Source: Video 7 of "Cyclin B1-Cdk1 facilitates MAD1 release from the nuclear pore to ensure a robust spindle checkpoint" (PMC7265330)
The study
The authors use gene-edited human RPE1 cells to ask what the interaction between cyclin B1, the partner of the mitotic kinase Cdk1, and the spindle checkpoint protein MAD1 does as cells enter mitosis.

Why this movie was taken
It films clone 7D2, in which both copies of MAD1 carry the E53K/E56K change, two acidic residues studied for their role in contacting cyclin B1. Reversine (166 nM), a low dose meant to inhibit the checkpoint kinase MPS1 only partially, was added just before imaging. A companion movie shows parental cells with the same treatment. Panels, left to right: cyclin B1-Venus; Ruby-MAD2 (checkpoint protein); RFP670-MIS12 (marks kinetochores); merge of MAD2 (green) and MIS12 (red). Spinning disk confocal, one image every 2 min, 16 frames. Scale bar 5 µm.

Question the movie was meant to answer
In this mutant under partial MPS1 inhibition, where are cyclin B1 and MAD2 over time, in particular relative to kinetochores, and how do the kinetochores behave during mitosis?

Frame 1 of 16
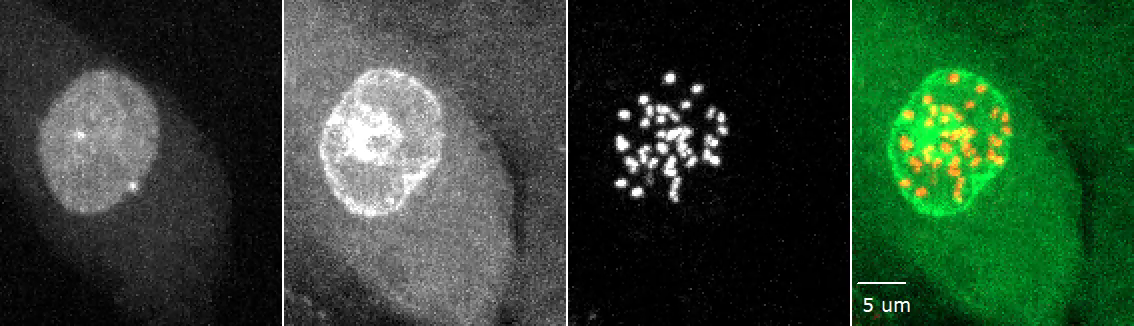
This RPE1 cell is in late prophase, poised to enter mitosis: cyclin B1 has concentrated in the nucleus, yet the nuclear envelope still confines it. Cyclin B1 activates Cdk1, which drives chromosome condensation and envelope breakdown. MAD1 binds MAD2 and, in interphase, is known to sit at nuclear pores; MAD2 therefore serves here as a proxy for MAD1, which is not itself labelled. MAD2 outlines the nuclear rim, so the E53K/E56K MAD1 probably still brings it to pores.

Normally MAD1–MAD2 leaves the pores for unattached kinetochores, helped by MPS1, and there generates the checkpoint signal that restrains APC/C and so protects cyclin B1 until chromosomes attach. The experiment asks whether a MAD1 impaired in cyclin B1 contact can still do this when MPS1 is partly inhibited.

The MIS12-marked kinetochores are scattered through the nucleus, some as close pairs, as expected of replicated chromosomes before spindle capture. MAD2 shows no clear match to them. Its bright internal patch lies near one of two cyclin B1 spots; these spots are probably centrosomes, and the patch may be envelope indented by one of them, though a nucleoplasmic pool is possible.

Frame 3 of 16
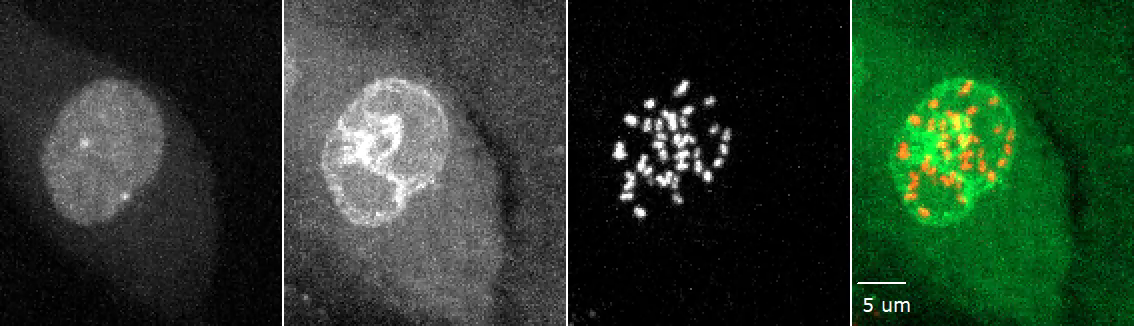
The nuclear envelope is being remodelled just before breakdown but has not yet lost its barrier function: over these 4 min cyclin B1 stays concentrated in the nucleus. The internal MAD2 patch has resolved into curved folds, and a new ridge joins them to the notch in the rim beside the second cyclin B1 spot. This continuity with the rim favours the earlier envelope-indentation reading over a nucleoplasmic pool. In other cells, dynein on the envelope pulls it along centrosomal microtubules, folding and finally tearing it; that probably happens here, since the folds gather near the two presumed centrosomes.

MAD2 has also thinned along much of the remaining rim, which could reflect envelope drawn into the folds, MAD1–MAD2 starting to leave pores, or some bleaching. It has not clearly moved to kinetochores: MIS12 spots remain scattered, many as pairs, without matching MAD2 foci. Whether the mutant MAD1 can make that transfer is therefore still open.

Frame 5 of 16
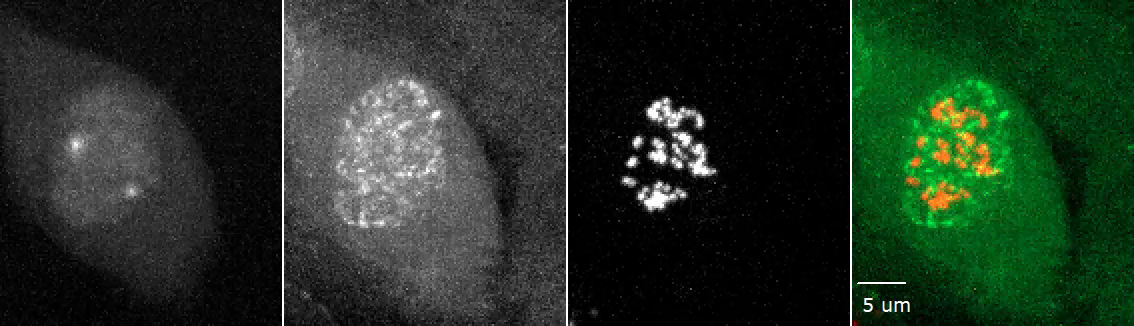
The cell has crossed into prometaphase: within the first 2 min of this interval the nuclear barrier failed, and cyclin B1 lost almost half of its excess over the cytoplasm. The rest remains as a haze over the former nucleus. The two spots now stand out as the nucleus dims around them, which strengthens their reading as spindle poles. Cyclin B1 shows no clear kinetochore foci.

MAD2 has broken from rim and folds into a fine network, then into separate dots and short dashes that still trace much of the old nuclear outline. MIS12 kinetochores meanwhile moved inward and bunched between and beside the poles, probably through early microtubule capture. MAD2 dots coincide with them no more often than chance (about 38% against 34%), and peripheral ones are left behind. Much mutant MAD1–MAD2 therefore probably remains on envelope or pore remnants. This need not come from the mutation: a parental cell given the same reversine dose also keeps MAD2 dots on the old nuclear outline for several minutes after its barrier fails, so partial MPS1 inhibition, or ordinary envelope disassembly, could explain it. Crowding still leaves room for weak kinetochore binding at the centre.

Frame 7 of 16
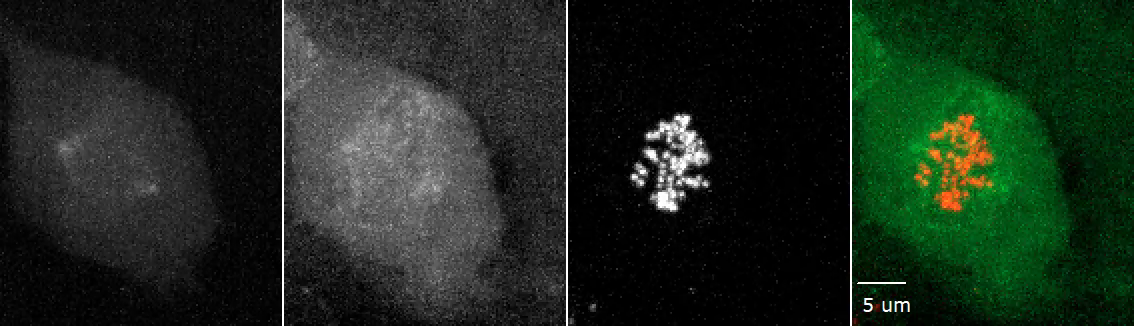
The mutant MAD1–MAD2 assemblies on the nuclear remnants have been lost, but MAD2 has not accumulated on kinetochores to match. Within 2 min the dots thinned to arcs at the old nuclear margin; by 4 min MAD2 is mostly diffuse, so its stay there was transient. Faint MAD2 enrichments sit at both cyclin B1-marked poles, perhaps from dynein-driven transport along microtubules.

The spindle is meanwhile gathering chromosomes: MIS12 kinetochores have merged into a broad band across the pole-to-pole axis, with a few still near one pole. These unaligned kinetochores lack clear MAD2, although attachment would also remove it. A parental cell given the same reversine dose does load MAD2 onto kinetochores at a comparable stage, so weak recruitment here probably needs the mutation as well as partial MPS1 inhibition.

Cyclin B1's nuclear haze has lost its outline, leaving a softer central enrichment, and the poles have dimmed to about half, with faint extensions inward, probably along spindle fibres. Total cyclin B1 drops by about a fifth in the last 2 min, against roughly a tenth per image before, so APC/C-driven destruction is probably beginning on top of bleaching.

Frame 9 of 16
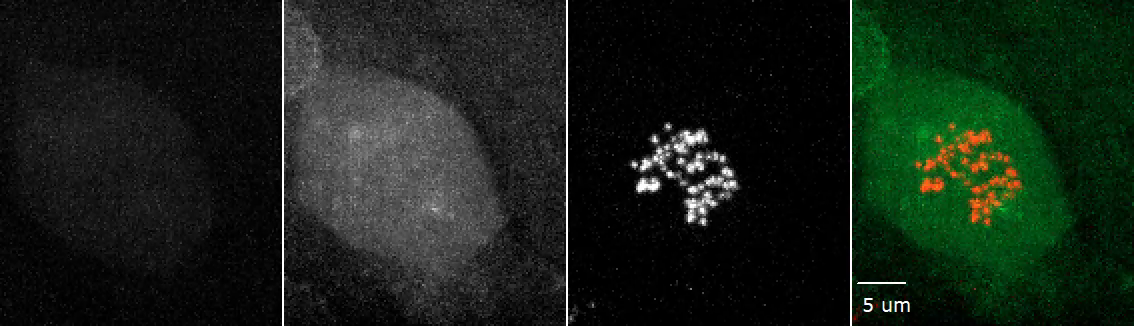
The cell is entering anaphase without having formed a tight metaphase plate, only about 10 min after envelope breakdown. Cyclin B1 falls first: within 2 min it dims throughout the cell and almost vanishes from the poles, and by 4 min only about a third of the signal at the start of this interval is left. Each 2 min step removes about 40–45%, far more than the roughly 10% lost per image before, and cytoplasm and poles fall together, so APC/C-driven destruction explains it better than dispersal or bleaching.

The MIS12 kinetochores are still one broad, uneven band as cyclin B1 drops, then spread toward both poles over the next 2 min. APC/C also destroys securin, which frees separase to cut cohesin, so sisters are probably separating, although individual pairs cannot be followed. Many kinetochores still bridge the middle, suggesting late-aligning or misattached chromosomes.

MAD2 remains diffuse with spots near both poles and no clear kinetochore foci. A checkpoint too weak to delay APC/C fits this early exit. The parental cell filmed at the same reversine dose aligns its kinetochores and separates them only about 34 min after breakdown, so the mutation probably contributes, though this compares single cells.

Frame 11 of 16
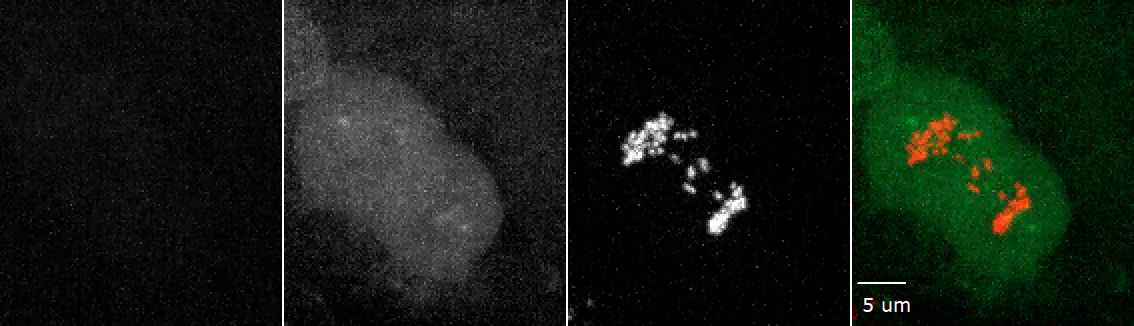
The cell is in full anaphase, but its chromosomes are segregating with errors. The MIS12 kinetochores split into two polar groups within 2 min and the groups then compact, while a trail of stragglers remains between them. Some stragglers join a polar group by 4 min, leaving several in the middle. A few look elongated along the spindle, suggesting merotelic attachment, in which microtubules from both poles pull on one kinetochore; unresolved neighbours could look similar. Such errors are expected when anaphase starts before alignment and error correction are complete.

The MAD2-marked poles also move apart, from about 11.5 to 17 µm, so spindle elongation is adding to the separation. The cell lengthens and its sides begin to pinch between the groups, probably an early cleavage furrow.

Cyclin B1 is now essentially at background, so low Cdk1 activity probably permits these exit events. The lagging kinetochores lack clear MAD2, but this is no longer a test of recruitment: merotelic kinetochores are attached, and low Cdk1 normally blocks checkpoint re-engagement.

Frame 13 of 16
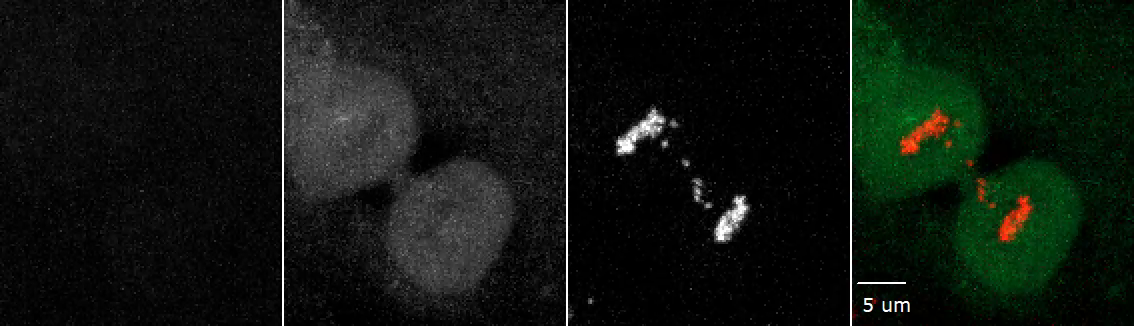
The cell is dividing its cytoplasm before all its chromosomes have cleared the middle. The furrow cuts deeply within 2 min, and by 4 min only a narrow neck joins two rounded daughters. Cyclin B1 remains at background; in other cells, the fall in Cdk1 activity lets RhoA build the contractile actomyosin ring at the midzone, which probably drives this rapid constriction.

The main MIS12 groups move about 2 µm farther apart and compact into plates, but the stragglers barely catch up. A few trail the larger daughter's group, one lies close to the neck, and a small cluster sits just inside the other daughter. Some elongated stragglers now appear as adjacent dots, so they may have been neighbouring or sister kinetochores rather than stretched merotelic ones. Chromosomes left this far out often form micronuclei in other cells.

MAD2 stays diffuse, with no clear kinetochore foci. Its polar spot fades in the smaller daughter, while a short streak persists poleward of the chromosomes in the other, perhaps at the centrosome.

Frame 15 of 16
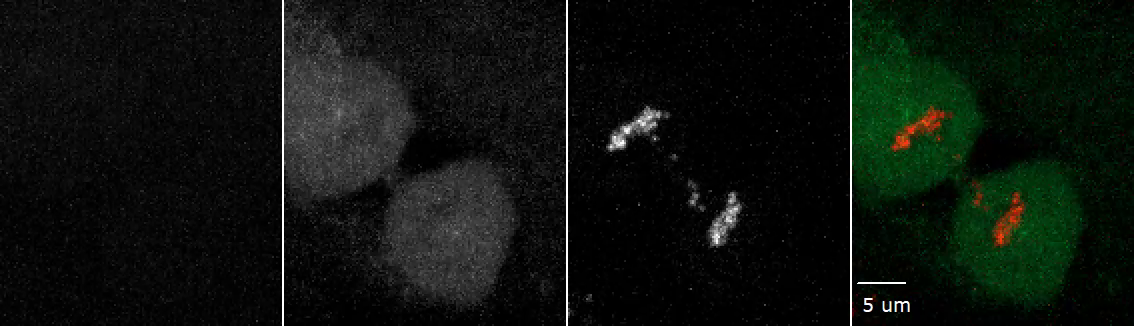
The daughters are now in telophase, held together by a narrow neck, and segregation has nearly stopped: the main kinetochore groups barely move further apart. In the larger daughter the nearest straggler closes on its group. The kinetochore beside the neck shifts about 1.4 µm away from it, but roughly half of that matches the movement of its daughter's main group, so it still trails well behind. The small cluster in the other daughter stays outside its main group. Chromosomes there are candidates for micronuclei, but no chromatin or envelope marker is present to show this.

MIS12 dims on main groups and stragglers alike, faster than it did during anaphase onset. In other human cells the MIS12 complex leaves centromeres as mitosis ends, so kinetochores may be disassembling, though bleaching or focus drift could contribute.

MAD2 stays mostly diffuse. A few faint spots beside the smaller daughter's kinetochores appear at 2 min and largely fade by 4, too brief to call recruitment. No MAD2 rim has formed around either chromosome mass, so mutant MAD1–MAD2 has not visibly returned to nuclear pores. Cyclin B1 remains at background.

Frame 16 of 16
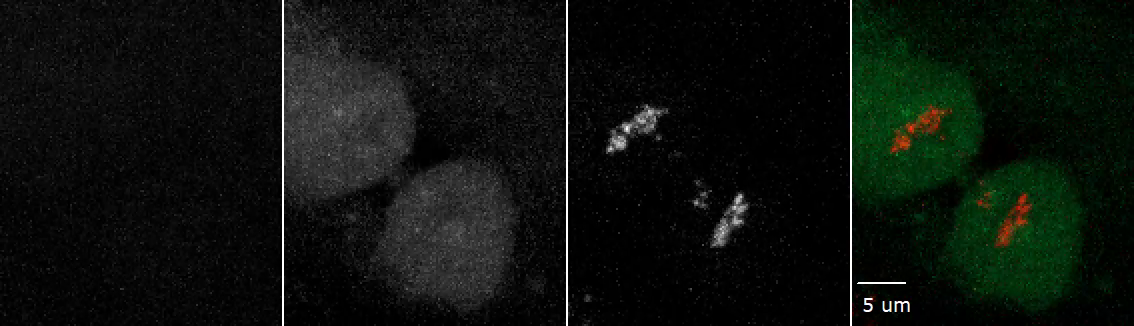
The daughters remain in telophase, and segregation has ended with its errors uncorrected. The small kinetochore cluster near the neck shifts about as far as its daughter's main group, roughly 0.6 µm, so it moves with that cell and does not catch up. In the larger daughter the near straggler stays beside its group, while the kinetochore nearest the neck fades almost to background. That could be loss of MIS12, as the continued slight dimming elsewhere suggests, or drift out of focus.

MAD2 still forms no clear rim around the chromosomes. Its polar spot persists in the larger daughter, and a faint patch lies beside the smaller daughter's main group, perhaps a pole. Return of mutant MAD1 to pores may simply come later.

Overall, MAD2 lingered on nuclear remnants, never clearly loaded onto kinetochores, and cyclin B1 fell before alignment, consistent with checkpoint failure. In companion films a parental cell at the same reversine dose loads MAD2 onto kinetochores and aligns, and an untreated 7D2 cell makes bright MAD2 foci, so mutation and partial MPS1 inhibition probably act together, although each comparison is one cell.

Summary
Cyclin B1–Cdk1 drives mitotic entry, while MAD1–MAD2 at unattached kinetochores normally restrains APC/C until chromosomes attach. At 0 min cyclin B1 fills the nucleus and MAD2 marks its rim and, probably, envelope folds. The nuclear barrier fails between 4 and 6 min. Cyclin B1 then spreads out over several minutes, remaining enriched at the poles, while MAD2 persists at 8 min as dots and dashes tracing the old nuclear outline. By 12 min MAD2 is mostly diffuse, with faint pole signals and no clear kinetochore loading.

The MIS12-marked kinetochores gather into a broad band but never a tight plate. Cyclin B1 nonetheless begins to fall faster between 10 and 12 min and loses two thirds of what is left by 16 min, most simply through APC/C-driven destruction. Kinetochores begin separating by about 16 min, roughly 10 min after envelope breakdown. Stragglers trail the two groups at 20 min, and the furrow cuts deeply by 24 min with some still between them. At 30 min a small cluster remains outside one daughter's main group, and MAD2 has formed no clear rim around either kinetochore mass.

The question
Largely answered for this cell. Cyclin B1 goes from nucleus (frames 1–3) to cytoplasm, a fading central haze and poles (frames 4–7), without clear kinetochore foci, then reaches background by about frame 11. MAD1 is unlabelled; MAD2, its proxy, goes from rim and folds to nuclear remnants (frames 4–6), then to diffuse signal and poles (frames 7–9). Its dots match kinetochores no better than chance, although crowding could hide weak binding. Kinetochores align incompletely, separate early and lag (frames 7–13), leaving a displaced cluster (frame 16).

The companion films help assign cause. A parental cell at the same reversine dose loads MAD2 onto many kinetochores, forms a plate and separates about 34 min after breakdown. An untreated 7D2 cell forms bright MAD2 foci and holds cyclin B1 for longer than the cell here. Mutation and partial MPS1 inhibition together therefore best explain the failed checkpoint. Published work agrees: MAD1 with charge-reversed acidic residues is lost from kinetochores under an MPS1 inhibitor that wild-type MAD1 withstands [PMC7298293]. These remain single-cell comparisons.

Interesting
1. MAD2 outlasts the nuclear barrier as dots and dashes (frames 4–6), and does so in the treated parental cell too, so the mutation is not needed for it. Reversine may slow MAD1's departure from pore-basket fragments, perhaps through TPR, or this may be ordinary envelope disassembly. The persistence is clear; its substrate and cause are guesses. Co-imaging tagged MAD1, TPR and a membrane marker, with and without reversine, would test it.

2. MAD2 remains near the spindle poles as cyclin B1 there disappears (frames 9–11), and one polar streak persists at 24 min. Pole enrichment may therefore not require cyclin B1, and could reflect dynein-driven transport or centrosomal binding. Confidence is moderate, because the signals are faint. A centrosome marker, acute dynein inhibition and cyclin B1 depletion would help.

3. Stragglers are resolved unequally: the larger daughter's nearest one closes on its group, while several stay clustered in the smaller daughter (frames 13–16). These may be merotelic chromosomes destined for a micronucleus. In a companion DNA film, another mutant clone, 8B12, at the same reversine dose forms a plate yet still leaves small chromatin bodies outside its daughter nuclei. The lag is clear, the cause and fate here uncertain. Labelled chromatin, microtubules and lamin, filmed into G1, would show both.

